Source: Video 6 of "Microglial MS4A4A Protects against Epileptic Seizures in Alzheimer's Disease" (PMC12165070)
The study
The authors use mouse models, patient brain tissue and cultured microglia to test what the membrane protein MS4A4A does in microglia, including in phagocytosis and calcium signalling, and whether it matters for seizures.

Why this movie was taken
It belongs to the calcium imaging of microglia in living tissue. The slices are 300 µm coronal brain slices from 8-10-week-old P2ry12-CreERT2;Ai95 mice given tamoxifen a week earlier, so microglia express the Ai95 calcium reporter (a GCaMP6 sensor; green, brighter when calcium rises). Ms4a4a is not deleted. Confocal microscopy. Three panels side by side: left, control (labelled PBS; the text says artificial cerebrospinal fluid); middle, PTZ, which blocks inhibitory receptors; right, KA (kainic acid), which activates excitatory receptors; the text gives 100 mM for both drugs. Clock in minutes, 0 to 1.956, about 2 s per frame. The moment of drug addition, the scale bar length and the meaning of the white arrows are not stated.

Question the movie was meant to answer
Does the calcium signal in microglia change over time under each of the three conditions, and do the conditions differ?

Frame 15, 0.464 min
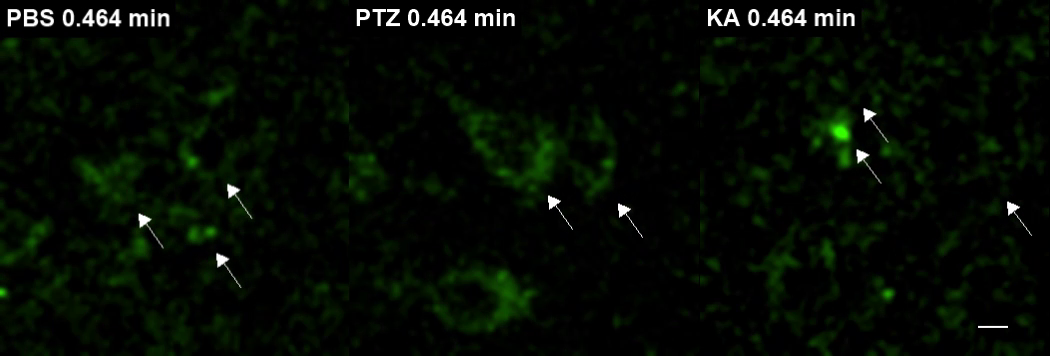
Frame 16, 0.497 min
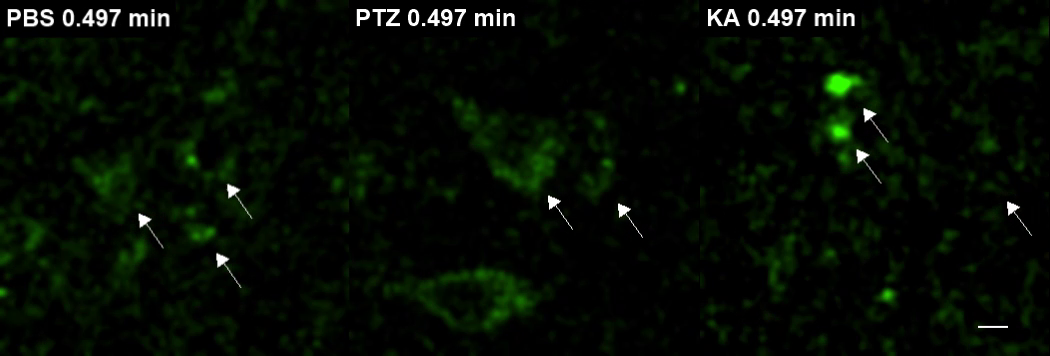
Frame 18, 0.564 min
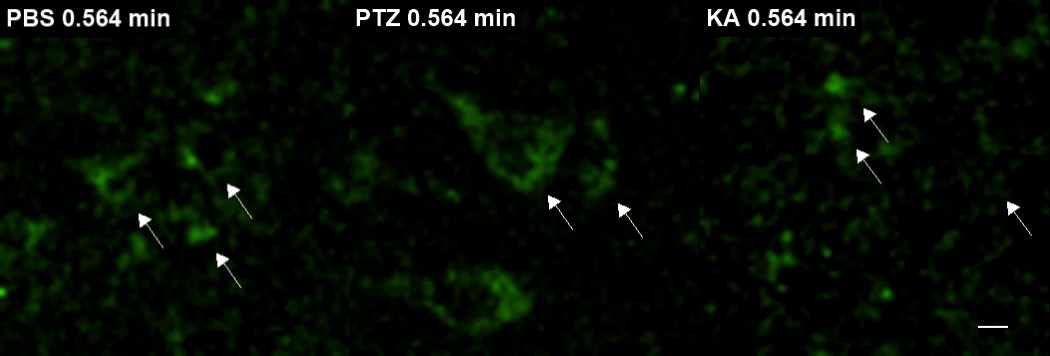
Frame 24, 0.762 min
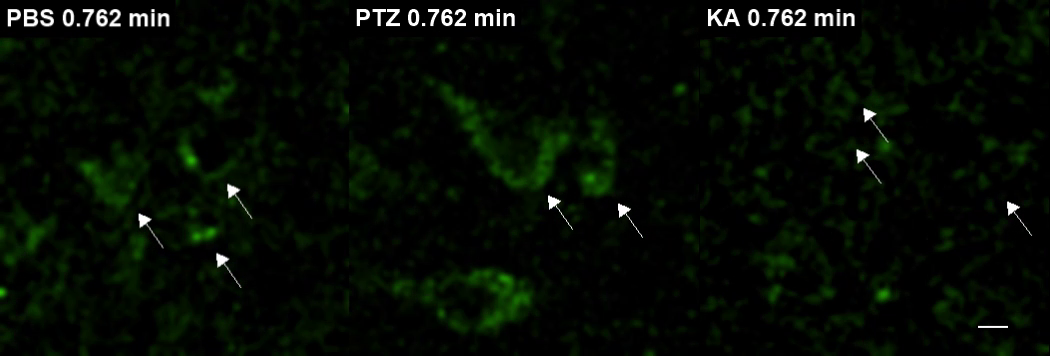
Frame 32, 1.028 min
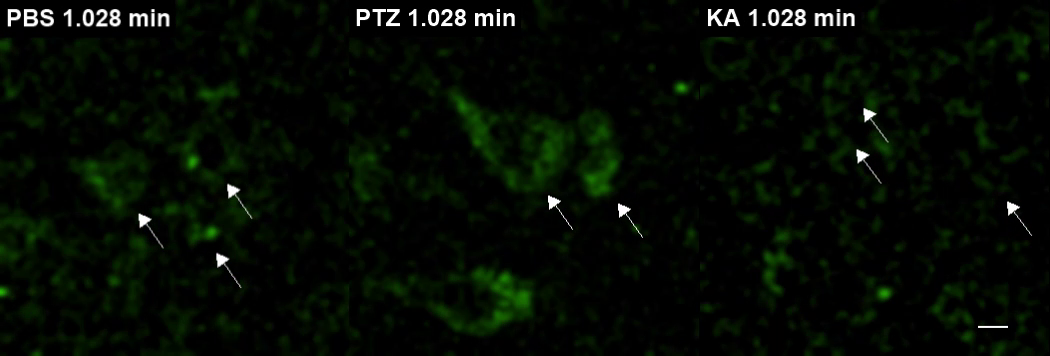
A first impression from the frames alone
One microglial site appears to signal in two modes: a seconds-long transient, then a signal lasting at least 40 s. The site lights strongly for two sampled frames (0.497-0.530 min), falls to less than half in one step and returns to rest. From about 1.26 min it lights again, peaks near 1.29 min, settles at roughly 60% of peak and is still lit at the end. The older bright spot shifts in the same direction by a similar amount between the events, so the location matches after drift. The partner site by the lower arrow fires only the first time. A switch from store release to sustained entry (store-operated or purinergic), failing calcium clearance, or local damage under strong excitation could explain this; the mechanism is inference.

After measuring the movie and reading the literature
One slice spot flashes, then stays lit
In one mouse brain slice given kainate, one of three active spots carrying a calcium sensor flashed for a few seconds, went dark for about 40 seconds, then lit again at the same place and stayed lit for at least 42 seconds until the movie ended.

What cannot be tested comes first: there is no inert marker, cell stain, blocker, second kainate slice or time of drug addition. The claim is about one site of three, in one field.

For that site the observation holds. A dim resting structure beyond the upper arrow brightens sharply in frame 16, is at 27% of its displayed peak two frames later, and is at rest by frame 19. After about 40 s at rest it rises again in one frame (39), peaks in frame 40, and settles at about 55% of that peak above rest until the end. All 22 frames from 39 to 60 exceed the largest null region, though only 14 exceed twice that value. A fall to a plateau fits better than a single decay, and the last 16 frames are not distinguishably sloped; a 42 s record cannot show how long the state lasts.

The decisive check was drift. The panel slides steadily, and surrounding tissue gives the same displacement with or without the older bright spot. After correction the events sit within 1.5 pixels, the second footprint lies wholly inside the first, and their shapes correlate at 0.95. Event 1 is clipped, so its true amplitude is unknown.

The lower site fired one frame before the upper in event 1, then stayed silent during event 2. A third site fired once, briefly. So two of three sites speak against a general switch. PBS showed no comparable event and PTZ one weak one, but each is a single field, so kainate as cause is untested.

The mechanism is open: two durations do not separate store release, entry, failed clearance or injury. Cell identity is also unproven. PTZ-panel cells look neuron-like, and event 1, about 4 s, is far shorter than the roughly 25 s microglial transients of PMC4424843. Against that, a P2ry12-CreER line labelled no neurons in PMC10153116.

The paper plots averages only. Its kainate trace has brief bumps returning near zero, at times that do not match this site. It does show a minute-long plateau in a cultured cell touching beads. The nearest known work, PMC7402678, reports raised process calcium in kainate seizures, then 1-4 min elevations and spreading waves over following days. BV2 cells show oscillations then sustained rises with ATP (PMC5083710). What is left as new is the brief-then-sustained order at one slice site, seen once. I judge it a single case of a known kind, worth longer, marked recordings.

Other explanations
1. Non-microglial structure (neuronal or other process), about 0.22. For: PTZ-panel cells are large, tapered, with a dark nucleus, so look neuron-like; event 1 is fast; no co-stain in the movie. Against: P2ry12-CreER labelled microglia, no neurons, with Ai9/YFP in PMC10153116, but the line here is an IRES-iCreERT2 insertion and may differ.
2. Local injury or bleb with failed calcium clearance, about 0.12, may overlap with the main reading. For: round persistent blob, stated 100 mM drug. Against: no growth (half-maximum area 276 then 277 px). No viability dye, so untested.
3. A different object moving or focusing into view, about 0.05. Against: smooth drift, one-frame onset, steady background, footprint inside event 1. No red marker to exclude it fully.
4. Noise, scaling or splicing, under 0.02. Against: 22 of 22 frames exceed the null maximum; no repeated frames.

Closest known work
Nearest: PMC7402678 (opened, passages). Same: kainate, microglial GCaMP microdomains, raised process activity acutely, sustained high transients of 1-4 min and spreading waves in the following days. Differs: awake mice, systemic kainate, long events reported over days. Left as new: only the order brief-then-sustained at one registered site within a minute, in a slice, n=1; no such pair was in the passages read, and its trace figures could not be viewed.
PMC4424843 (opened, passages): laser injury; transients average about 25 s. Event 1 is much shorter.
PMC10791787 (opened, passages): acute slices; transients about 5 times commoner in processes than somata; no kainate in the passages read.
PMC5083710 (opened, passages): BV2 cells; one response class is oscillations then a sustained rise under ATP. Same order of modes; differs in cell line, whole-cell signal and ATP.
PMC6386999 (opened, passages): spontaneous and UDP-evoked transients in vivo; duration varies with age.
PMC10153116 (opened, passages): CreER specificity.
PMC11189754: tried, not in the open collection.

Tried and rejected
Drift putting the events on different structures: rejected with and without the bright spot. Focus jump or repeated frames: no support. Same sequence in Rhod-2 movies: rule too loose, discarded. Video 2 as a repeat: rejected; local brightening lies at the beads and the whole-cell mean steps once, 89 to 150. Single slow decay instead of plateau: less well supported (AICc difference 7) but a 42 s record cannot settle it. My draft claim that nearly all late frames exceeded twice the null maximum: wrong, 14 of 22. Census at a fixed threshold also caught moving arrows and the scale bar after registration; removed by position.

